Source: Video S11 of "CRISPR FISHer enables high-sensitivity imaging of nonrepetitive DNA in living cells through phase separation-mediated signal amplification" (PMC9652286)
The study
The authors label chosen DNA sequences in living human cells with dCas9, a guide RNA carrying two PP7 aptamers, and foldon-GFP-PCP, a trimer-forming green protein that binds the aptamers. They apply it to chromosomal genes, viral DNA and small extrachromosomal circular DNAs (eccDNAs).

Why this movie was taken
It belongs to a set on eccDNA made linear. The linear version of eccGABRR1, an eccDNA found in HepG2 cells, was made by PCR and nucleofected with the labelling plasmids into U2OS cells, which lack the endogenous circle. The guide targets the eccDNA junction sequence. Green is foldon-GFP-PCP; bright spots are meant to mark the target, but unbound protein also gives background. Left: 3D view of the green channel in a white bounding box with grid. Right, in some frames only: computed spot tracks, with colour bars labelled Distance from Origin and Time; scale bar 5 µm. Tracking covers about 5 min; no clock is printed and the frame interval is not given.

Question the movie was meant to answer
How do the labelled linear DNA spots move over a few minutes, for comparison with circular eccDNA and chromosomal loci?

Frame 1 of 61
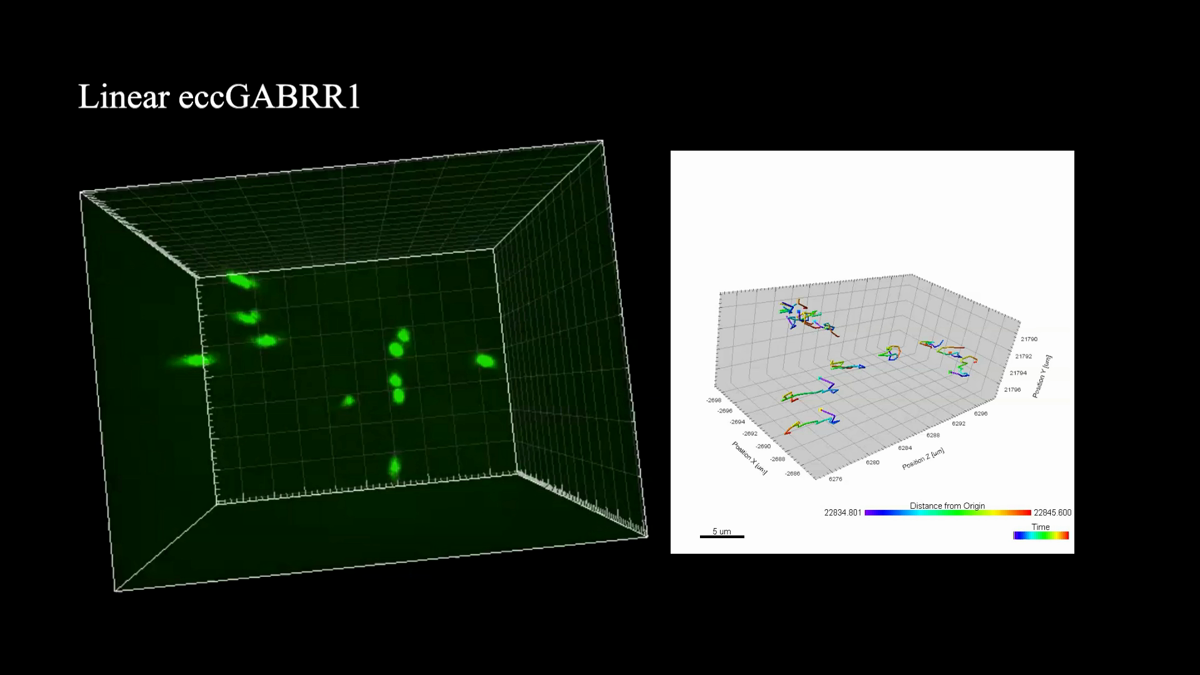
Linear copies of eccGABRR1 sit in a living U2OS cell as separate labelled foci. dCas9 and its guide bind the junction sequence without cutting it, and foldon-GFP-PCP trimers dock on the guide's PP7 aptamers. Because each trimer has several aptamer-binding arms, it can bridge more guides and build a bright assembly on a single site. U2OS cells lack the endogenous circle, so foci should report delivered DNA, though one focus could hold several copies or be a protein aggregate.

The experiment asks how freely this DNA moves. Unlike a chromosomal locus, it has no long chromosome arm to hold it. Its open ends, unlike a circle, could be bound by repair proteins, joined or degraded; none of these is labelled here.

About eleven foci stand above faint diffuse signal, probably unbound protein, some in close pairs; no marker shows the nuclear edge. The tracks already summarise the later recording: some paths fold back locally, suggesting confinement, while others run a few micrometres. Two neighbours trace nearly the same path, so they may be linked or carried by shared nuclear or cell movement. The distance scale, near 22,840, apparently uses stage coordinates, so its colours do not give displacement from each spot's start.

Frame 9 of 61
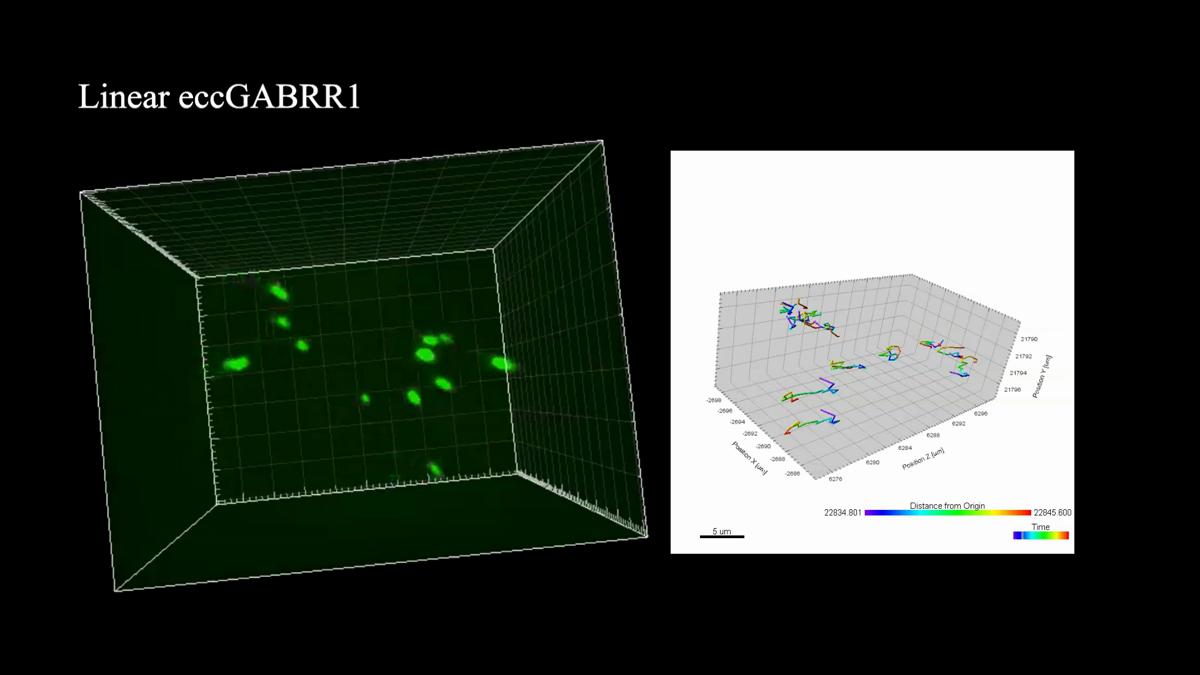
The whole set of labelled DNA foci is carried in one direction, so most of this early movement is probably not free diffusion of individual linear molecules. Almost every focus shifts the same way, quickly at first and then more slowly, while the bounding box stays still. A moving or turning nucleus or cell could do this, as could stage drift; without a nuclear marker the movie cannot separate them. Track lengths may therefore include this shared travel.

On top of it, neighbours change their relative positions. Two foci in the central cluster that were nearly stacked spread apart as one shifts about three times as far. Local chromatin movement, independent DNA motion or different depths in this perspective view could explain that. One focus now resolves into a brighter and a dimmer spot, making about twelve; two copies previously overlapping along the line of sight is likelier than a new one forming. No focus clearly disappears, so the label persists.

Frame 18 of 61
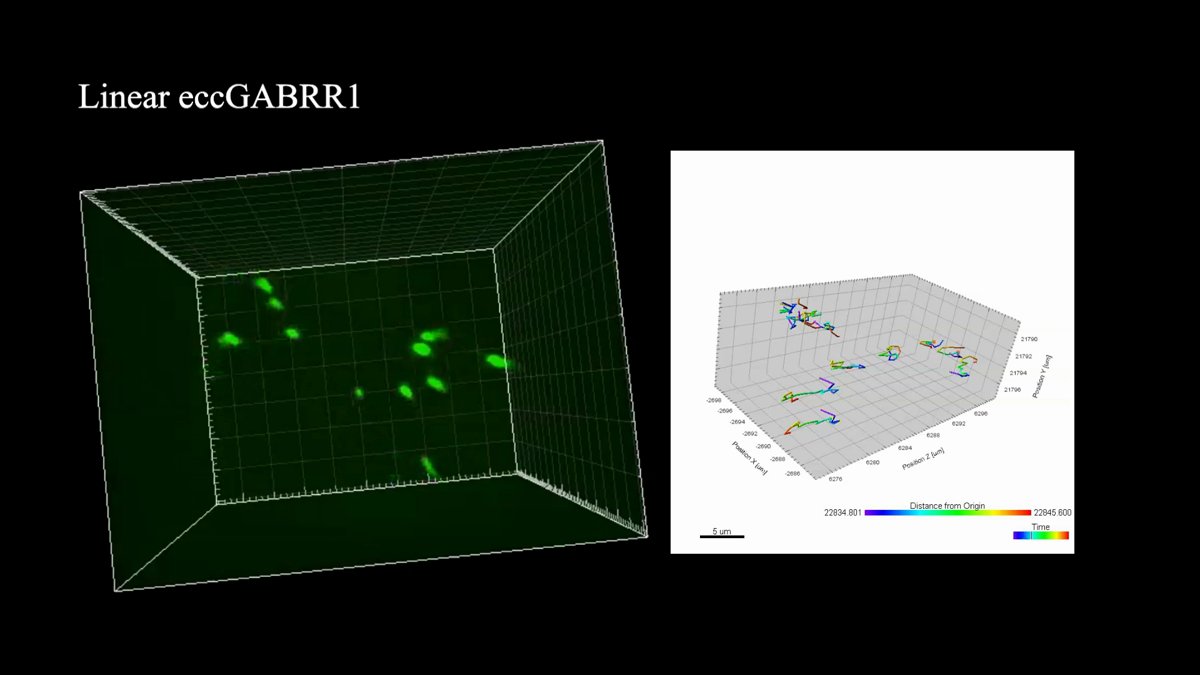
The shared carry of the labelled DNAs turns around: the foci that had been swept rightward now all drift back left and rise. The return is very unequal. The four foci in the group at the far left travel roughly two to five times as far as most others, while the central and right-hand foci creep only slightly. A turning or deforming nucleus could produce that gradient, and perspective would exaggerate it if the left group lies closer to the viewer.

Timing argues against purely rigid transport. The large left focus moves early and then slows, whereas the uppermost one barely moves at first and then jumps. Its neighbour closes about a third of their gap, probably reflecting local DNA or chromatin motion, though depth could contribute. On the right, the dim focus drifts against its brighter partner until they nearly overlap, which shows proximity in this view, not joining.

About twelve foci persist, so the assemblies are stable so far; neither degradation nor end-joining is evident.

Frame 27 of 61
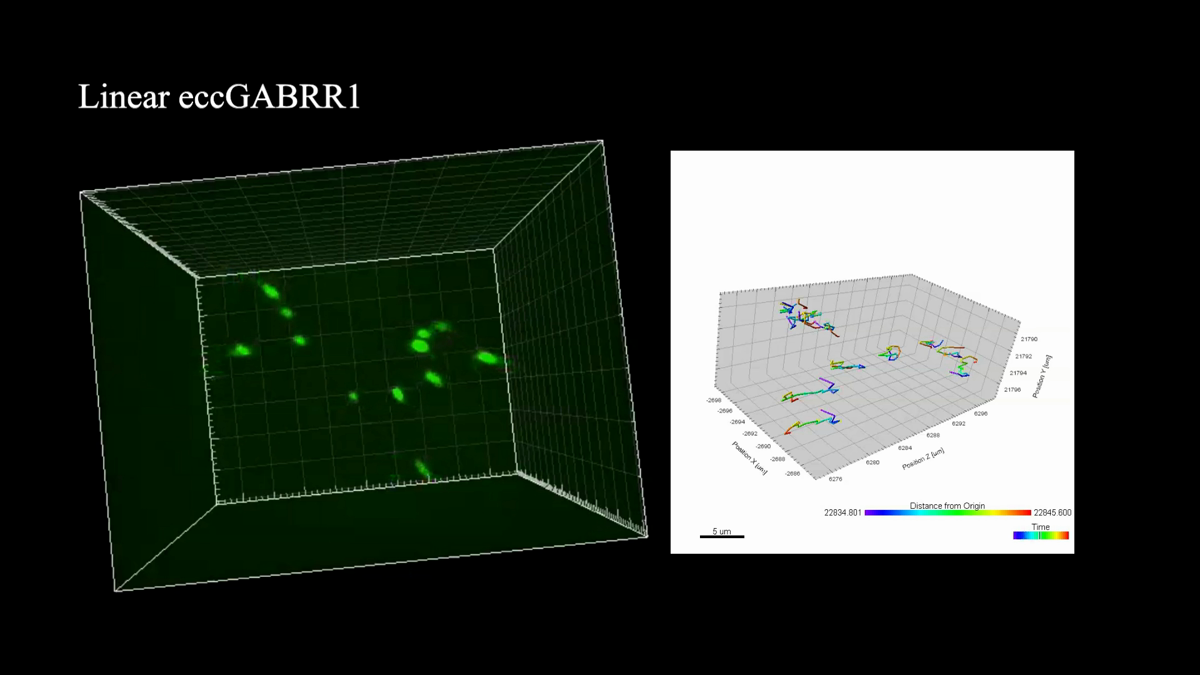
The labelled DNAs now move toward one another from opposite sides, so sideways stage drift or rigid sliding cannot be the whole explanation. The left group travels inward and down, mostly in a quick early burst, while the far-right focus creeps steadily inward; the two sides end up nearly a tenth closer. A nucleus rolling in depth or changing shape would probably do this. Drift along the viewing axis fits less well, because the lowest focus moves down while the central cluster edges up.

Local motion continues on top. The uppermost focus and its neighbour, which had been closing, separate by about a quarter, so that approach was reversible, as expected of DNA jostling within a restricted space. The dim right-hand focus shifts abruptly away from its brighter partner and the two resolve again, which argues against stable joining.

All twelve foci persist, so no wholesale loss of linear DNA is evident.

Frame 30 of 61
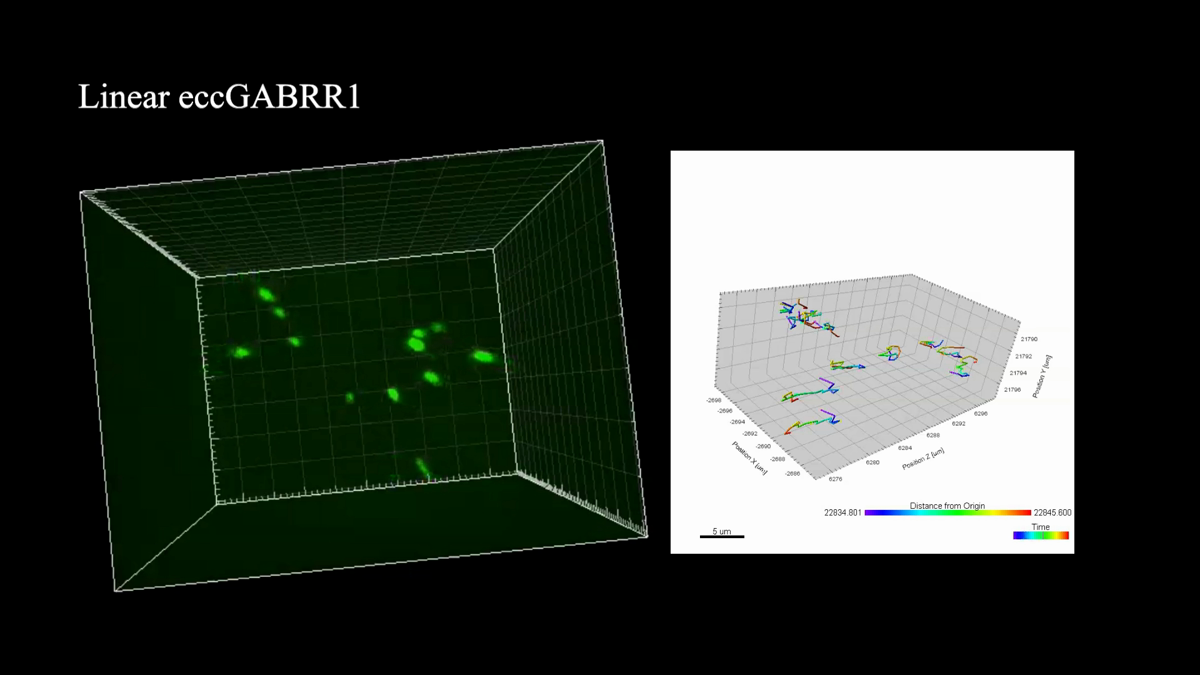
The labelled DNAs return to mostly shared travel: nine or ten of the twelve foci shift toward the left over these three frames, most by similar small amounts. Most of the upper-left group thus reverses its earlier inward movement and now travels alongside the right-hand foci, so the convergence largely pauses. It is not undone, because the far-left focus hardly shifts sideways while the far-right one keeps going inward, leaving the outermost foci slightly closer still. A nucleus rocking or shifting back could carry the foci like this. Sideways stage drift could also contribute, but the far-left and lowest foci stay almost in place sideways, so it is not a complete account.

The second focus of the upper-left group moves furthest, closing about a sixth of its gap to the uppermost one. That pair has now approached, separated and approached again, which fits local jostling within a restricted space better than steady separation or joining, though depth changes could contribute. The dim right-hand focus and its brighter partner stay resolved and move nearly together. All twelve foci persist.

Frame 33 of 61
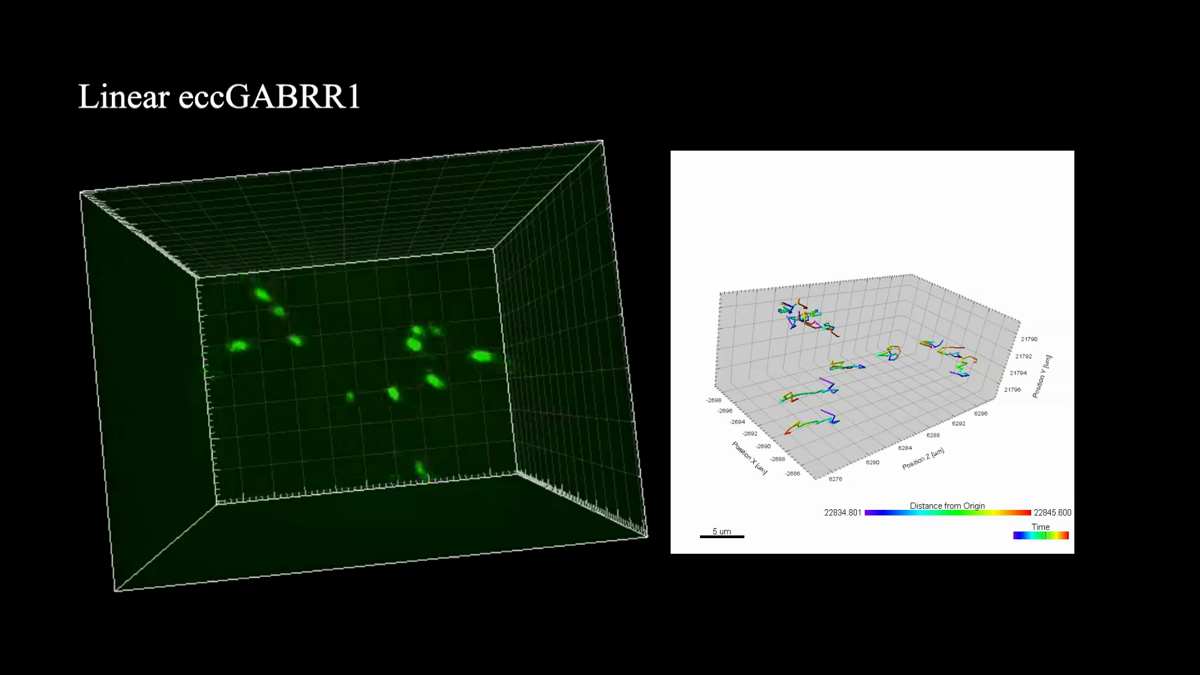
The shared carry weakens, and the labelled DNAs now move mostly in separate directions, which points to local motion of the DNA or the chromatin around it. The far-left focus moves furthest, mostly upward, while the other three foci of its group barely rise. The bright focus below the central cluster goes the opposite way, down and to the right, and two foci to its left stay almost still. Neither stage drift nor a rigid sideways shift would produce this mixture, though slight rocking of the nucleus could contribute.

Within the cluster, the upper focus rises and its gap to the large one widens by about a quarter, so these two are probably not tightly joined; a change in depth could exaggerate that separation. The uppermost pair, in contrast, keeps nearly the same spacing, so its last approach did not continue. The displacements remain short, consistent with restricted movement. All twelve foci persist, with no sign of degradation or merging.

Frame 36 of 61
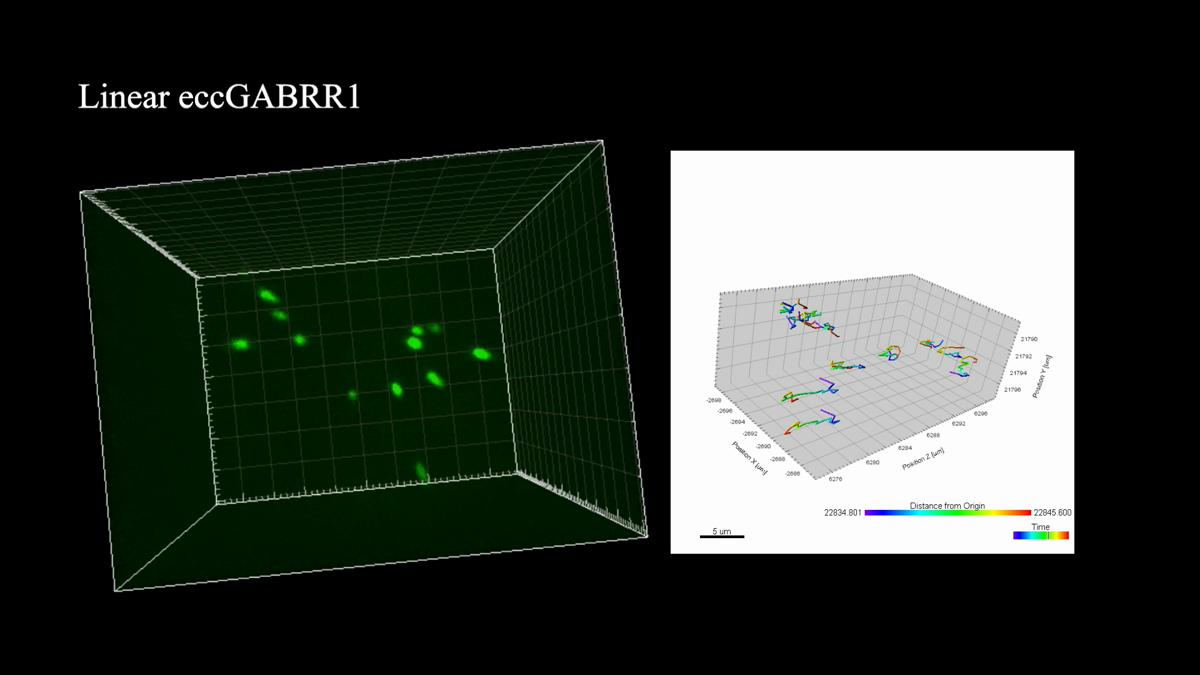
The labelled DNAs are still making short, separate moves, and several now turn back, as expected if each is held in a limited neighbourhood. The upper focus and the large focus of the central cluster close part of the gap they had opened, and the bright focus below them drifts back up after its earlier descent. The focus to its left, nearly still before, now moves up and to the right, closing about a tenth of their separation.

Some shared motion probably remains: the upper-left group shifts mainly inward, partly undoing its earlier leftward travel, while several foci on the right rise slightly. Slow rocking or deformation of the nucleus could carry regions differently. Yet the uppermost focus moves sideways as its neighbour mostly drops, so that pair turns while keeping nearly the same spacing. A loose link or shared chromatin could do this, but so could chance or depth. All twelve foci persist, with no sign of merging or loss.

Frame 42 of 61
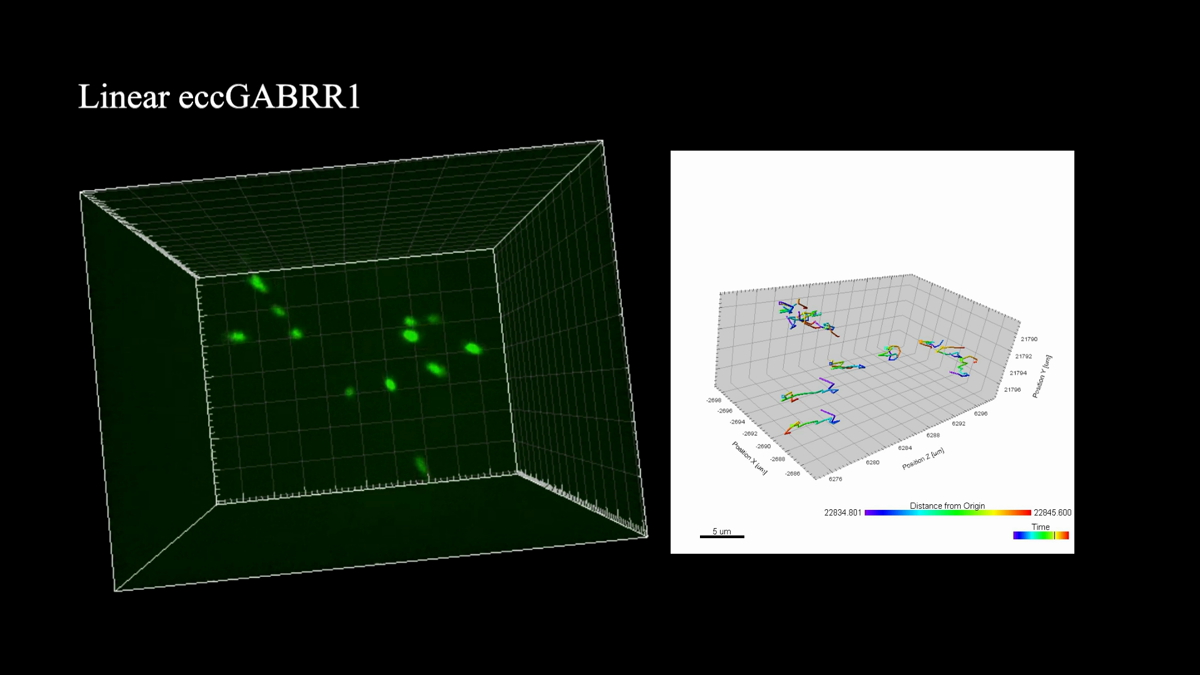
The labelled DNAs return to shared travel, with all twelve foci shifting upward and several also moving left. Foci in and to the right of the central cluster rise mainly early, then many drift left. A rocking or shifting nucleus probably carries them, with stage drift a possible contributor. The unequal steps, from barely moving to a clear jump in the uppermost focus, rule out a uniform sideways shift alone.

Local motion adds to this carry. The uppermost focus moves steadily away from its neighbour, widening their gap by nearly half, which weakens the earlier suggestion of a link, at least a short one. The two bright foci below the central cluster also separate, by about a fifth, reversing their recent approach. The faint focus beside the cluster lags as its upper member moves left. Independent DNA jostling or moving chromatin could explain these changes, and depth could exaggerate them. All twelve foci persist, with no sign of loss or merging.

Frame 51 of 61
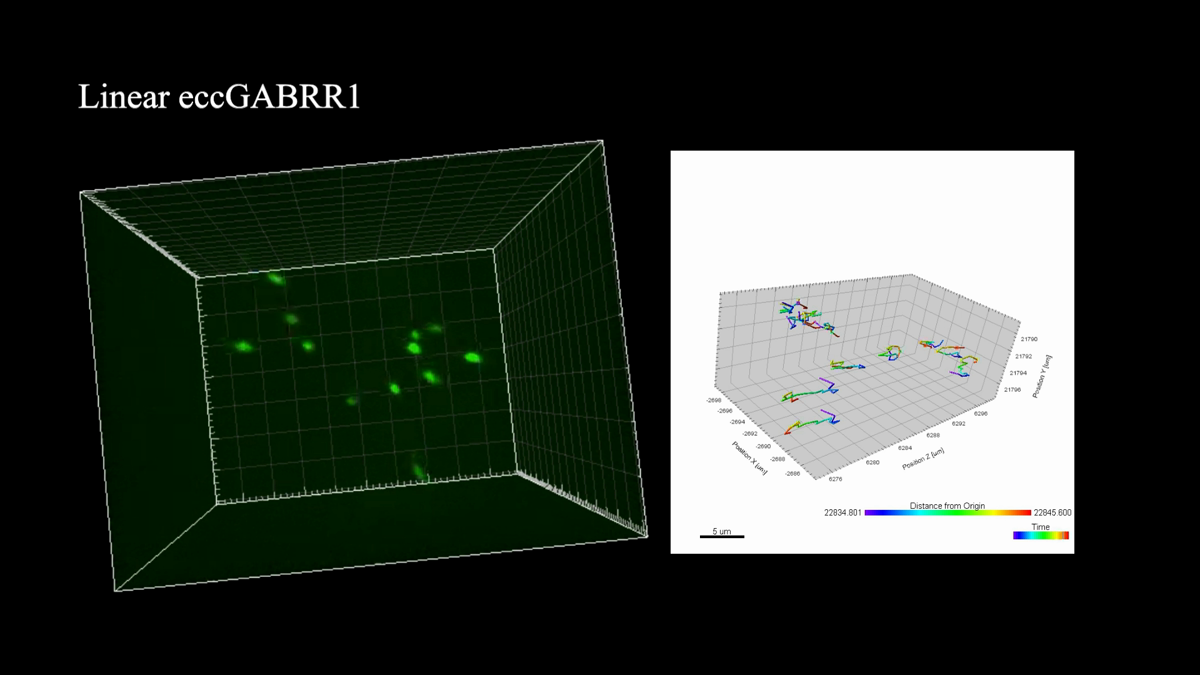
The labelled DNAs reverse their recent upward carry: eleven of the twelve foci end lower, with most of the descent coming late in the interval. Many first drift slightly left, then the upper-left group swings inward while the far-right focus hardly shifts sideways, so the two sides draw closer again. This to-and-fro fits a nucleus rocking or deforming better than steady migration. Stage drift could add to the shared descent but cannot explain the unequal sideways steps.

The uppermost focus is the exception, jumping late to the right and slightly upward. Its gap to its neighbour narrows, then widens to about a quarter more than at the start, so any link between them must be loose. The two bright foci below the central cluster close by about a fifth, largely undoing their separation, as expected of DNA jostling within a restricted space; depth changes could contribute. All twelve foci persist, but all have faded, losing roughly a tenth to a half of their displayed signal. A loss shared by every focus is best explained by photobleaching of foldon-GFP-PCP, perhaps with a depth change as the set moves, so it is not evidence of DNA loss.

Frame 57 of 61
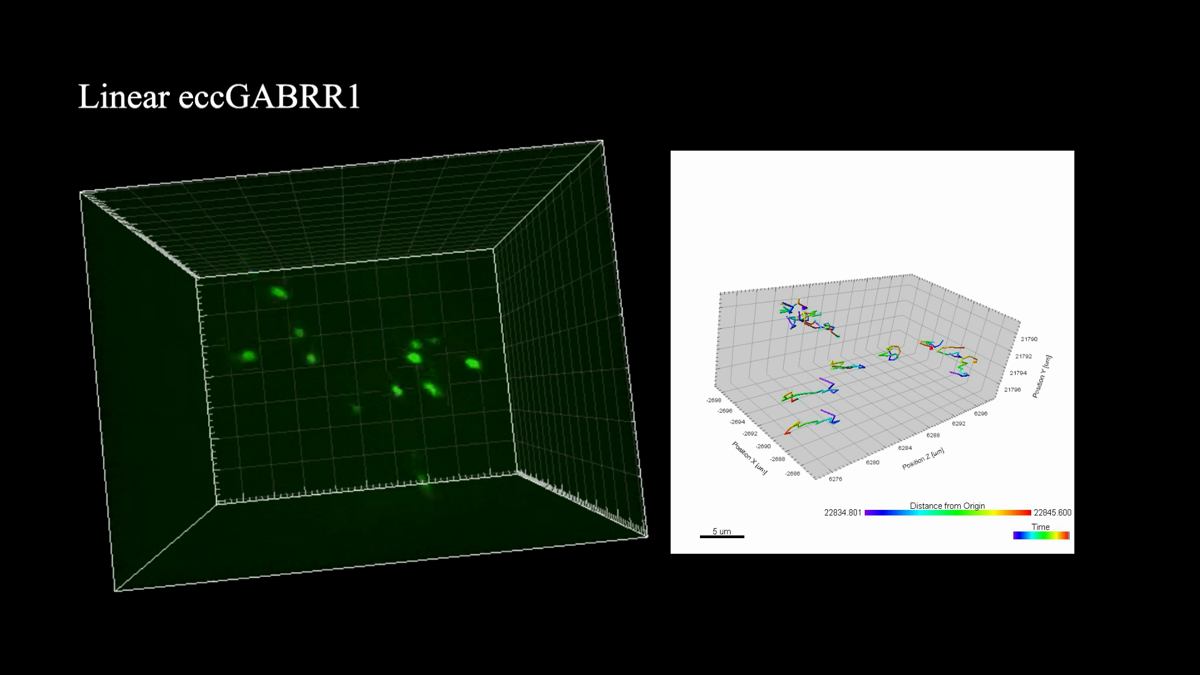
The shared carry continues downward: all twelve labelled DNAs end lower, but most of the drop comes early and the set then nearly stops. Such a burst and pause fits a rocking or shifting nucleus, or a stage step, better than free diffusion of separate linear molecules.

The steps are still unequal. The left bright focus below the central cluster barely descends, so the large cluster focus closes their gap by about a sixth; slower local chromatin or a different depth could explain this. The uppermost focus drops fastest and then rises slightly, while its neighbour stays down, so their gap dips and reopens. That again suggests short-range jostling rather than a rigid link.

All twelve foci remain detectable, but most keep fading. The lowest focus, the faint one left of the bright pair and the dim one beside the cluster lose a third to a half of their displayed signal. Most brighter foci lose less, and display saturation at their centres hides some of the loss. Bleaching of foldon-GFP-PCP could account for much of this, with the weakest foci nearing the display floor; depth change or label loss may add to it, and DNA degradation cannot be inferred.

